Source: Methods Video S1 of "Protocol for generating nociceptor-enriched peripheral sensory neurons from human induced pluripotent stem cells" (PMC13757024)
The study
The authors describe a stepwise protocol in which human induced pluripotent stem cells (lines iPS12 and iMR90-4) are turned into neural crest cells, replated on laminin/poly-L-ornithine and matured into sensory neurons with BDNF, GDNF, NT-3 and beta-NGF. Cultures are checked by microscopy, molecular assays and functional assays.

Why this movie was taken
It is one of the functional checks on the differentiated cultures. The cells are loaded with Fluo-4 AM, a calcium dye that is brighter when intracellular calcium is higher, and filmed in time-lapse with KCl used as a depolarising stimulus. Single greyscale panel, 61 frames, with no printed labels, clock or scale bar. The paper does not state which line is shown, the age of the culture, the KCl concentration used for imaging, the frame interval, the pixel size, or the frame at which KCl is added (or whether the recording includes a period before it).

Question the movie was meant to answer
Does the Fluo-4 signal in these cells change over the recording with KCl stimulation, and if so, when and in which cells or parts of cells?

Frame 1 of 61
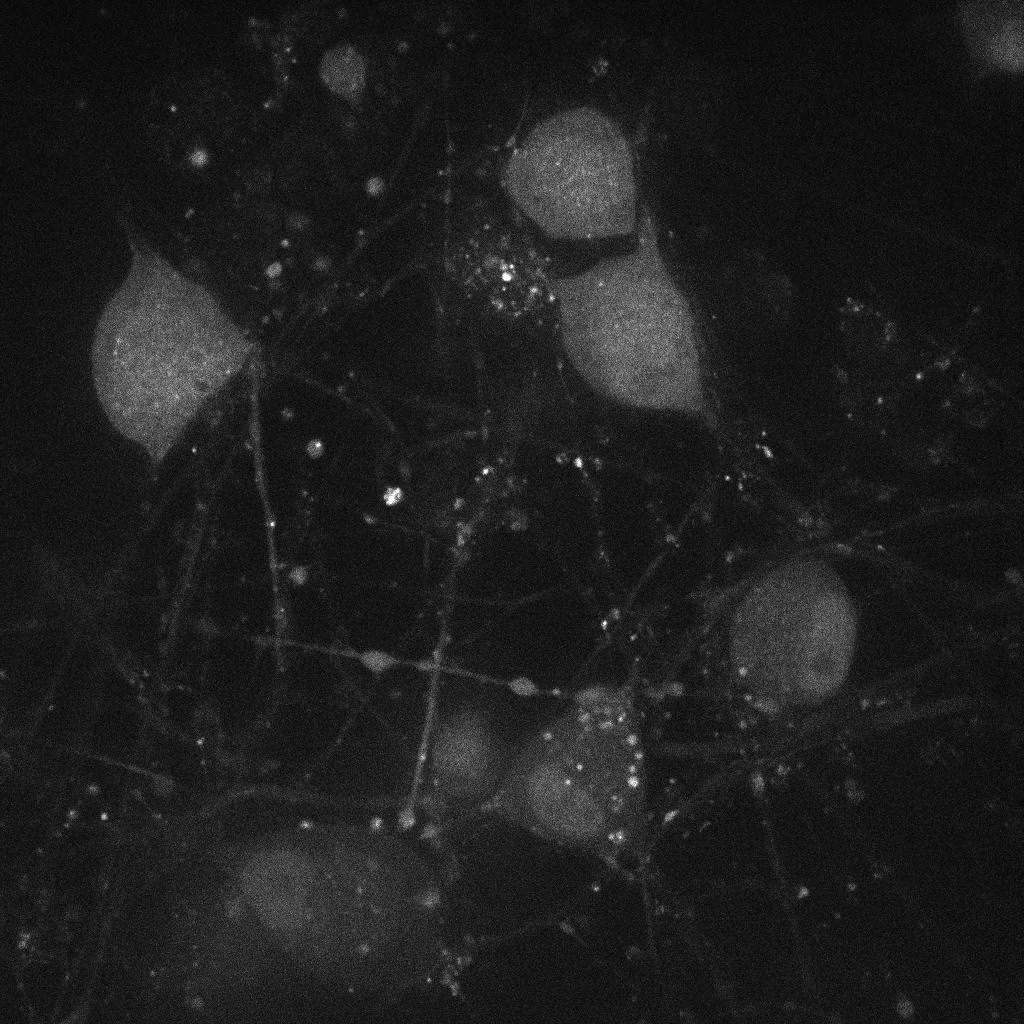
The culture is a sparse network of iPSC-derived sensory neurons: rounded or teardrop-shaped somata, tapering into neurites that cross one another. At rest such neurons hold a negative membrane potential through potassium conductance, and pumps keep cytosolic calcium near 100 nM. Raising external KCl collapses the potassium gradient and depolarises the membrane. Cells with functional voltage-gated calcium channels should then admit calcium, often amplified by release from the ER, and Fluo-4 should brighten; in other iPSC-derived nociceptor cultures 25 mM KCl evokes prominent somatic calcium transients (PMC7348931). The test therefore asks whether these cells are excitable; it does not by itself identify nociceptors.

No neuron stands out here as strongly active: Fluo-4 is moderate and even across the left-hand and paired somata, dimmer in the right-hand one, and most neurites are faint. This probably represents baseline, though one frame cannot show whether KCl is already present. Fluo-4 is a single-wavelength dye, so differences between cells may reflect loading, thickness or focus rather than calcium. One thin neurite carries spindle-shaped varicosities, which could be normal swellings or early stress. Three dimmer cells have nuclei brighter than their cytoplasm: the right-hand neuron, the granular cell and the large lower cell. The lower two may be flatter, non-neuronal cells, but nuclear brightness alone cannot show that. The brightest puncta are probably dye trapped in vesicles or debris, so they are poor reporters of cytosolic calcium.

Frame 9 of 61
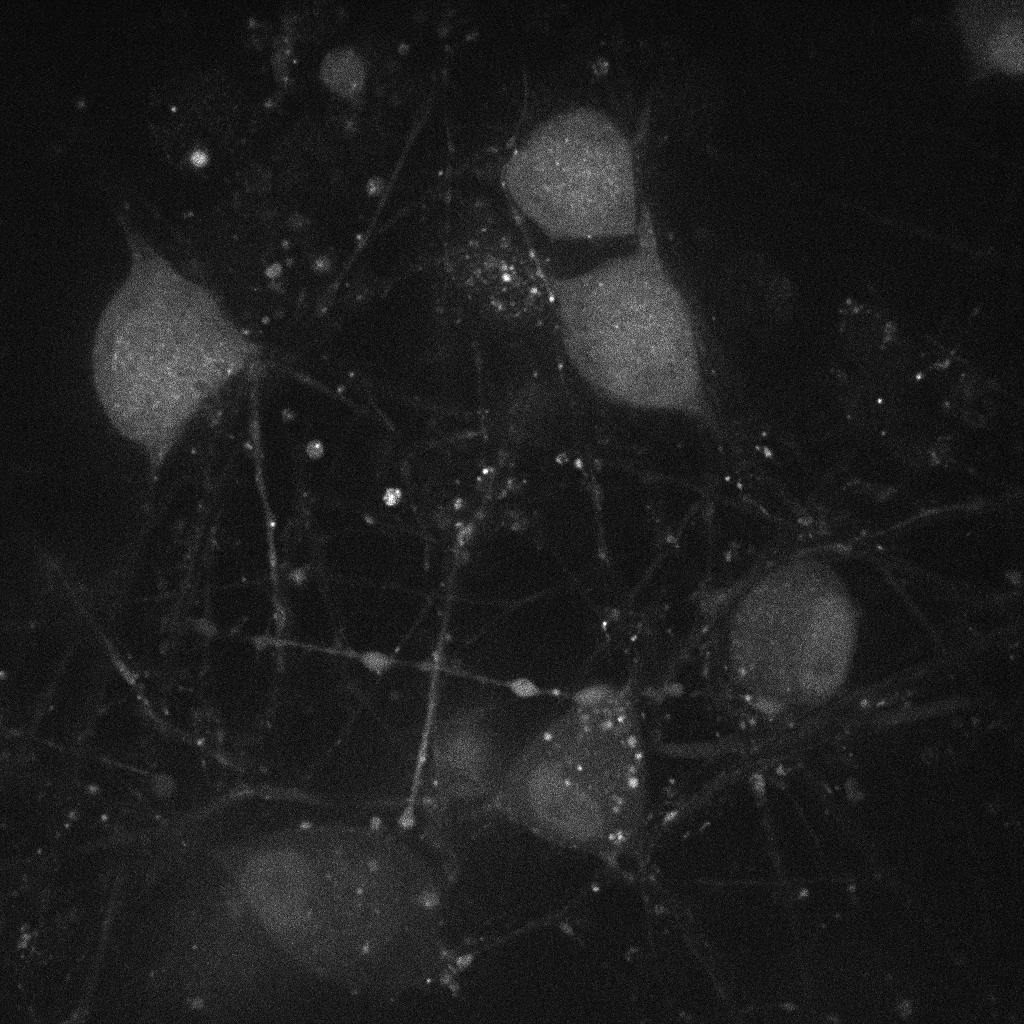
The neurons' cell bodies still hold calcium near its starting level: Fluo-4 in the large somata neither rises nor spreads, so there is no sign yet of the culture-wide calcium entry that effective KCl depolarisation should cause. This fits a baseline period, or a stimulus that has not yet reached the cells.

The neurites are less uniform. A thin process in the middle of the network becomes visible by frame 4 and has largely faded by frame 9, while a longer one below the left-hand neuron has become clearer. These could be local calcium rises from spontaneous firing; thin axons have a high surface-to-volume ratio, so modest channel opening can raise their calcium while somata barely change. But a slight focus shift is at least as likely, because dark inclusions in two somata have also become less distinct and a blurred round cell has dimmed. The beaded neurite keeps its varicosities in place, with no clear progression of swelling.

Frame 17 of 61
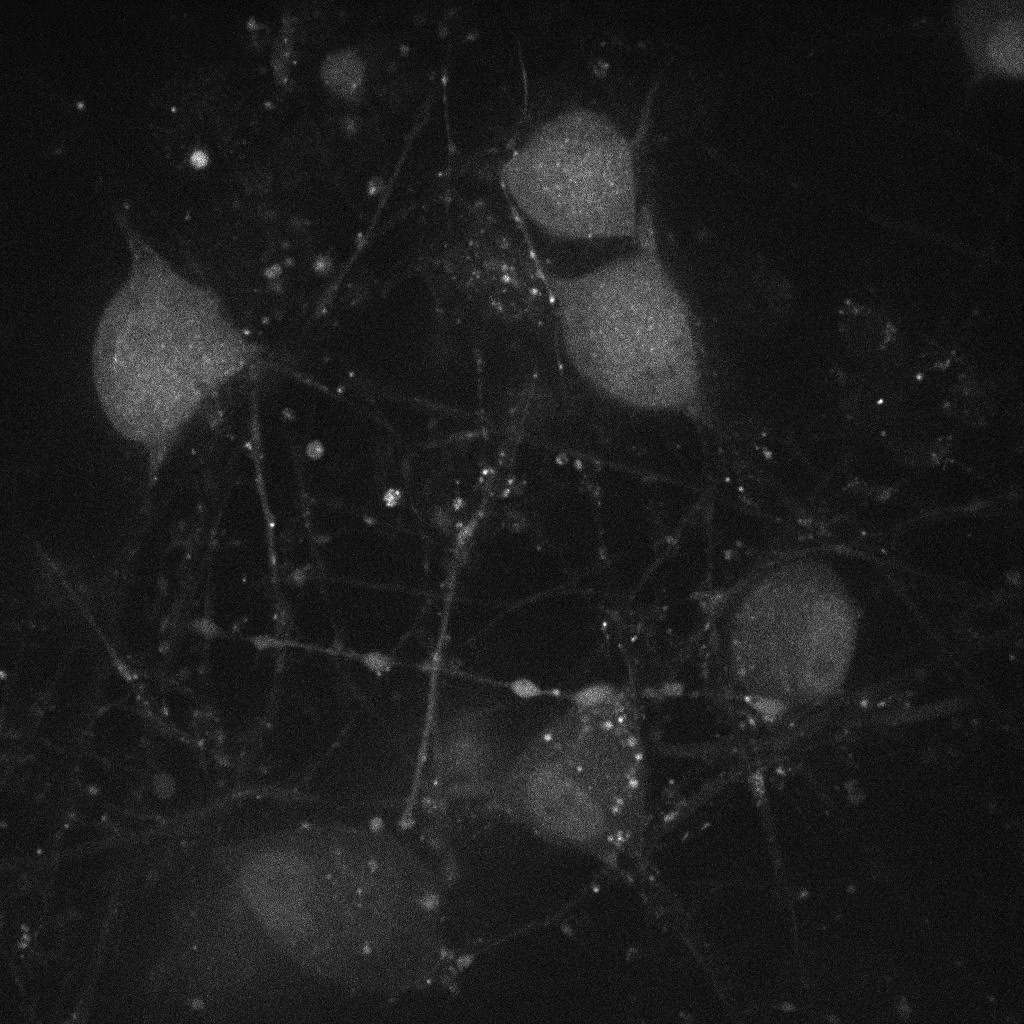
The neurons still show no depolarisation response. Fluo-4 in the large somata has slipped about 2–3% since frame 1 and never steps upward, so any voltage-gated calcium entry is too small or too brief to register here. If KCl has already reached them, they are not responding yet; a continuing baseline with slight bleaching or drift is the simpler reading.

The beaded neurite gains signal in its swellings, most clearly where it crosses the granular cell and beside the right-hand soma, each roughly a fifth brighter than at frame 9. Varicosities can concentrate calcium channels and mitochondria, so a slow local calcium rise is possible. However, the swelling left of the central process dims slightly and the blurred round cell fades further, while several upper neurites sharpen and a neurite above the large lower cell fades. That mixture favours a slowly shifting focal plane, and weakens the earlier suggestion of spontaneous firing. The right-hand and granular cells also lose nuclear signal, which could be focus, bleaching or a real change in the nucleus.

The granular cell's bright puncta largely keep their positions, consistent with dye held in vesicles, probably lysosomes, rather than cytosolic calcium signals.

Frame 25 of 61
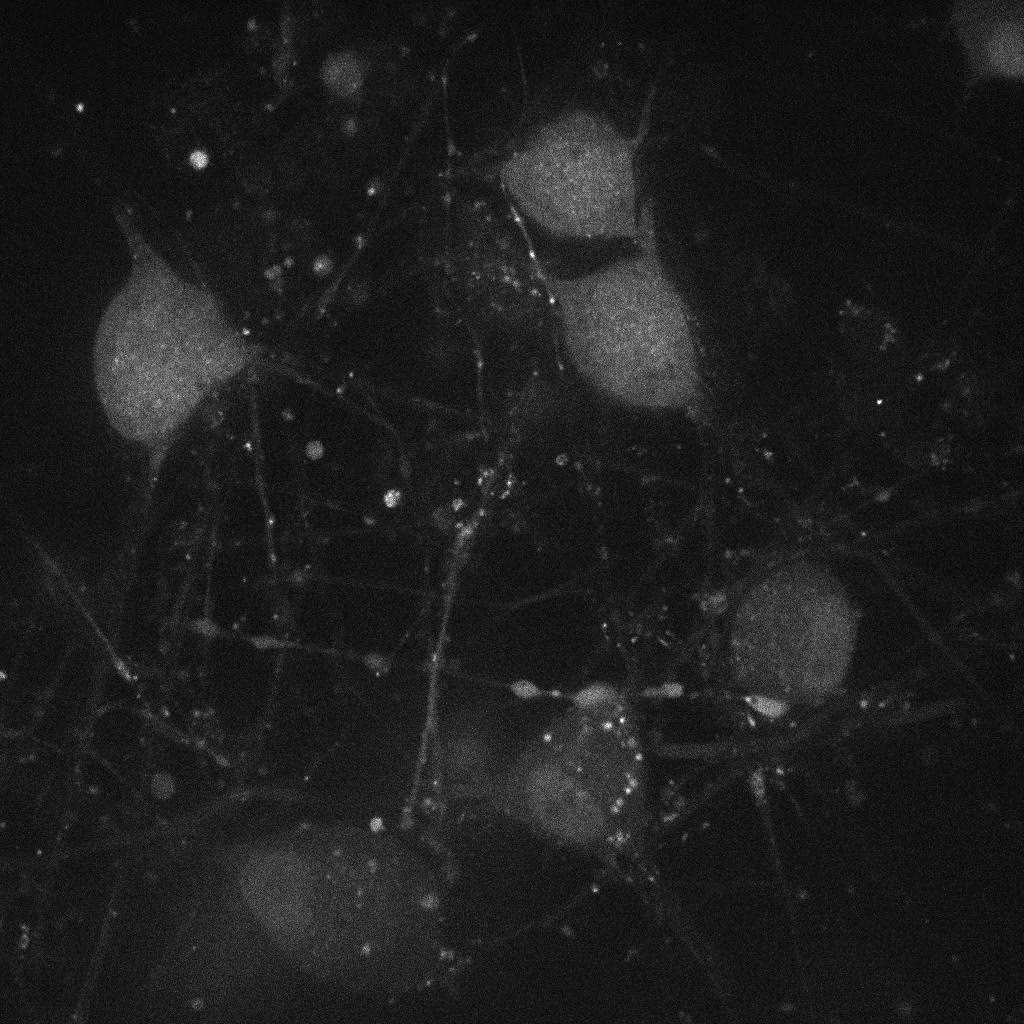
The neurons' cell bodies remain unresponsive. Fluo-4 in the large somata keeps falling slowly, to about 4% below the first frame, with no upward step in any of them, so the culture still shows no sign of the sustained calcium entry expected from effective KCl depolarisation.

The beaded neurite now behaves differently along its length: the varicosity beside the right-hand soma brightens by more than a third since frame 17, while the one left of the central process loses about a third and the thin shaft beyond it fades. A local calcium rise could do this if channels or calcium clearance differ between swellings. However, the right-hand neuron and the granular cell lose nuclear contrast over the same interval, and other neurites appear or fade without a common direction. An obliquely running neurite meeting a drifting focal plane therefore explains the pattern at least as well. The varicosities keep their spacing and spindle shape, so there is no evidence that the axon is swelling further or fragmenting.

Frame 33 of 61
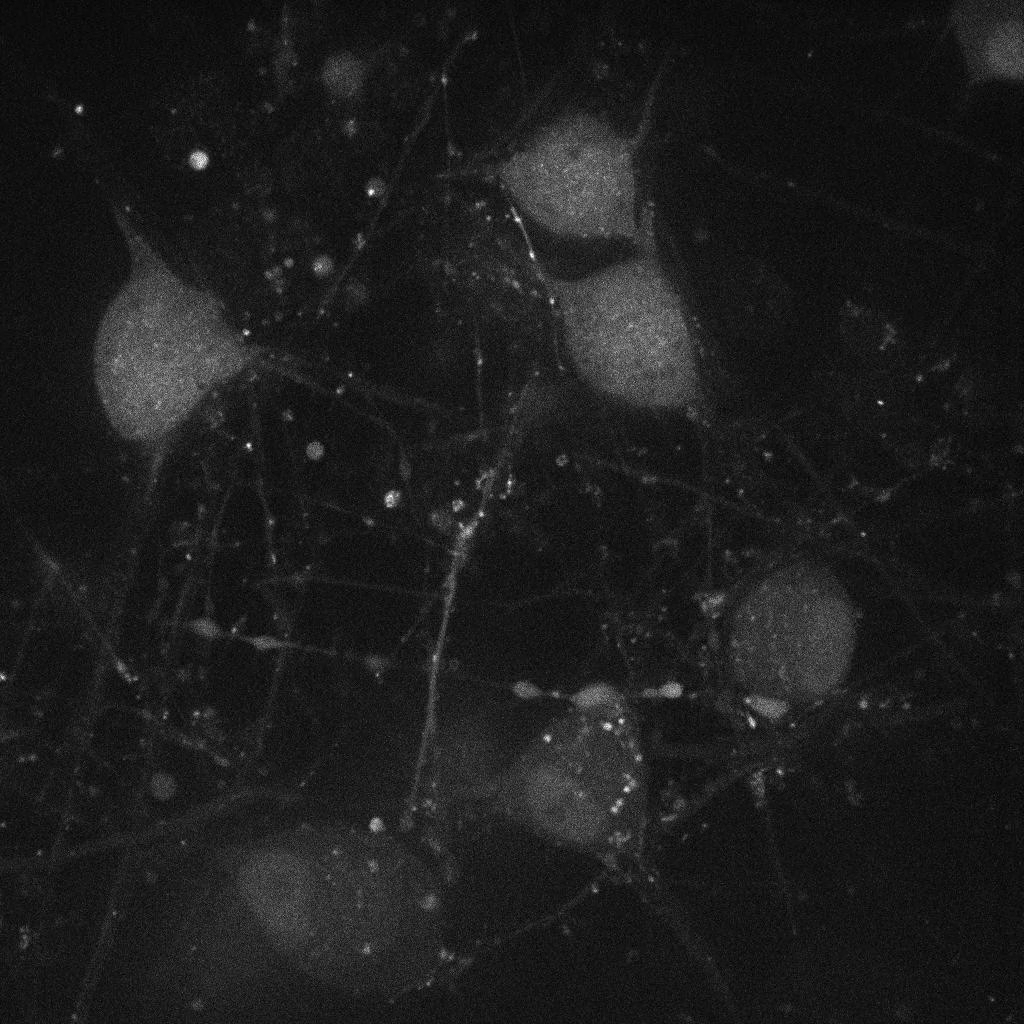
The neurons pass the midpoint of the recording without a depolarisation response. Fluo-4 in the large somata drifts to about 5–6% below the first frame, and no synchronous rise appears across cells, as bath-applied KCl should produce in excitable neurons. The gradual, shared fall fits bleaching and drift. Either the stimulus has not arrived, or any calcium entry is too small or too quickly cleared to register.

The varicosity beside the right-hand soma stops gaining signal and loses about a fifth, while the next swelling along, to the right of the granular cell, gains and the one to the granular cell's left dims. A small local calcium load being pumped out could dim one swelling, but opposite changes in adjacent swellings and in the surrounding structures argue for focal drift. The long central neurite becomes traceable further up toward the paired neurons, and a faint oblique process appears to its right by about frame 29. Meanwhile, the broad process below the right-hand neuron fades, and fine puncta become clearer in that neuron's soma. These mixed changes probably show different depths of a layered network rather than neurite growth or firing. The beaded axon remains intact.

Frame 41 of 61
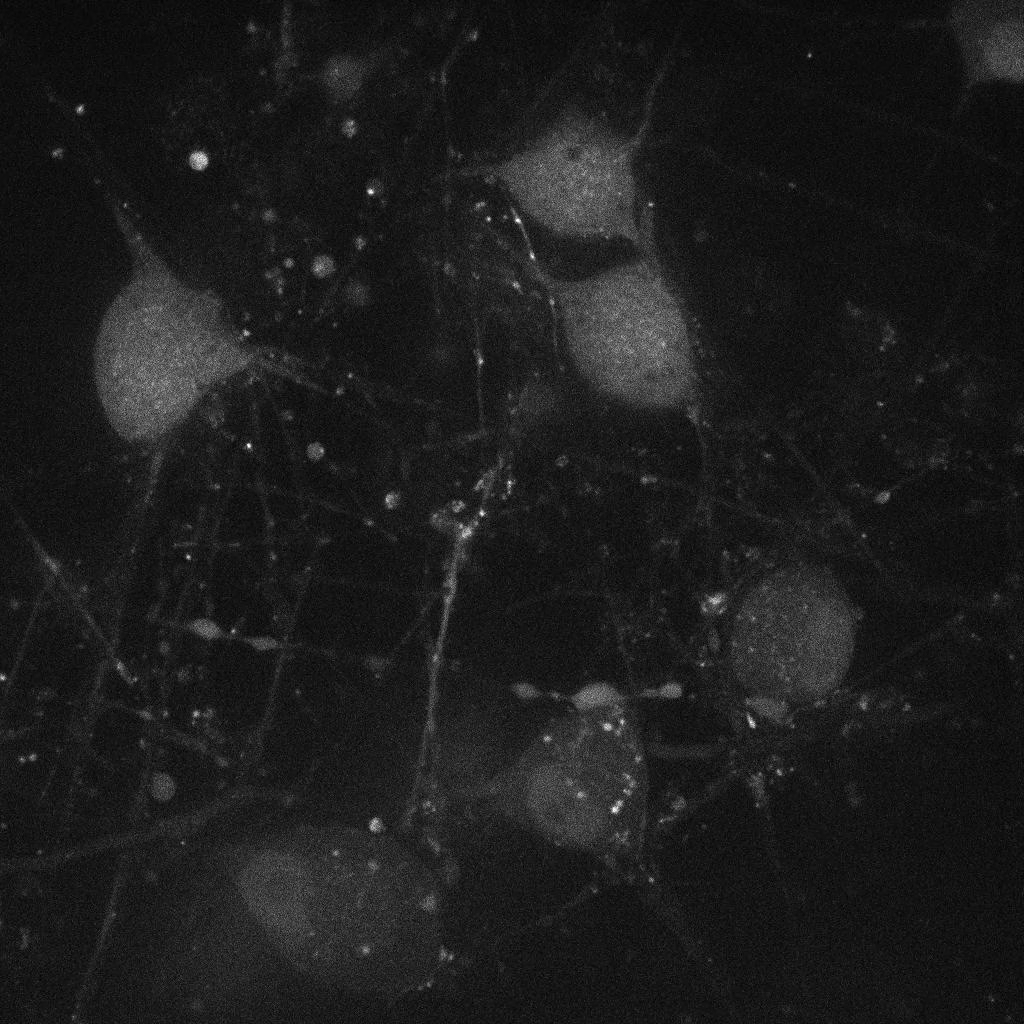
The neurons still show no depolarisation response two-thirds of the way through the recording. Fluo-4 in the large somata continues its slow decline, now about 6–8% below the first frame, with no shared rise or recovery. If KCl was already present, strong, sustained calcium entry did not follow; the frames alone cannot separate late addition from weak excitability.

The beaded axon again changes unevenly. The varicosity beside the right-hand soma and the next one along each lose about a quarter of their signal, while the outermost left-hand swelling gains a fifth and its partner dims slightly. Calcium clearance in some swellings is possible, but a small dark inclusion, probably a vacuole or other dye-excluding organelle, becomes more distinct in the upper paired neuron, the granular cell's nuclear outline sharpens, and a long upper neurite fades. Changes in such unrelated structures strengthen the focal-drift reading and weaken that of local calcium signalling. Intact somata and steadily spaced varicosities give no sign of acute excitotoxic swelling or axon fragmentation.

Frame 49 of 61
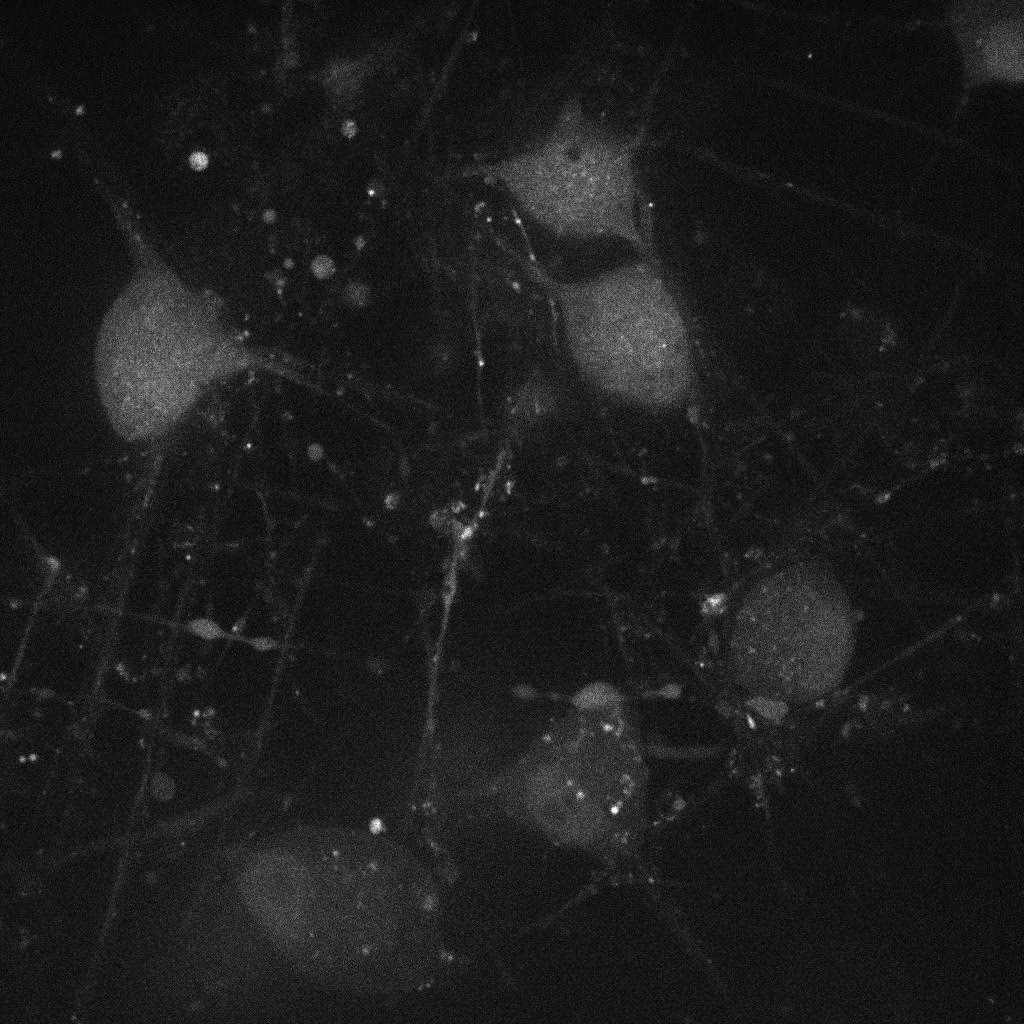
The neurons still show no calcium response to depolarisation. Fluo-4 in the left-hand, paired and right-hand somata continues to fall slowly, reaching about 8–10% below the first frame in the large somata, and no rise sweeps from cell to cell or appears in all of them together. With only twelve frames left, a late KCl addition remains possible, but the movie so far contains no evidence of voltage-gated calcium entry.

The beaded axon changes in opposite directions along its length: the outer swellings above the granular cell dim, while the central one persists. Around the left-hand pair of swellings, the shaft becomes traceable further left as its right-hand side fades. Local calcium clearance could dim individual swellings, but a short process emerging above the upper paired neuron and the loss of the right-hand part of the broad process over the large lower cell again favour focal drift. The newly traceable shaft shows that these swellings belong to a longer, continuous axon, arguing against fragmentation there.

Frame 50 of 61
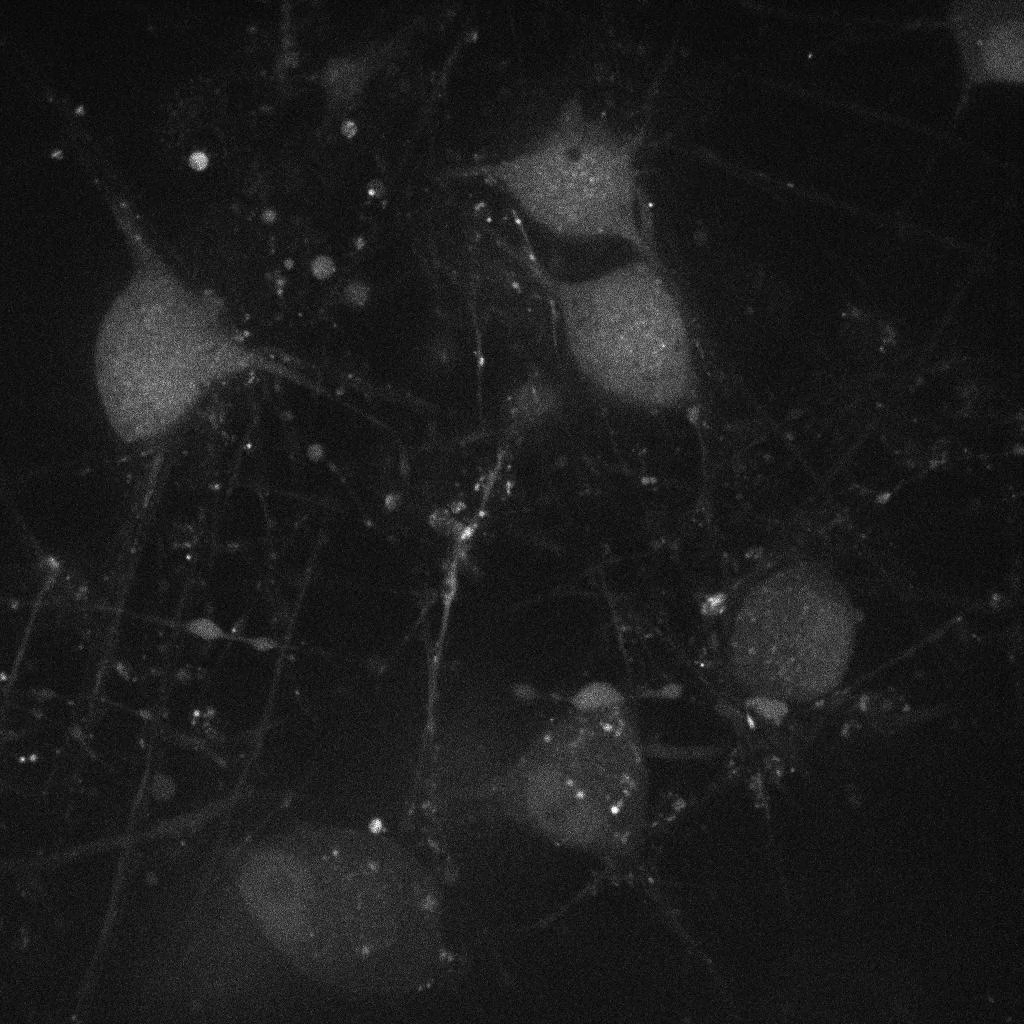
The neurons do not visibly change in this single-frame step. Fluo-4 in the left-hand, paired and right-hand somata stays on the same slow downward trend, within frame-to-frame noise, so there is no sign of the shared voltage-gated calcium entry that KCl should trigger.

The layered network is sampled at practically the same depth as before: the somata keep their outlines, the upper paired neuron keeps its dark inclusion, and the beaded axon keeps its swellings and shaft. Faint differences, such as nuclear texture in the large lower cell, are no greater than between earlier neighbouring frames and need no biological cause. The cells therefore enter the next step undisturbed, with neither a calcium response nor an abrupt movement.

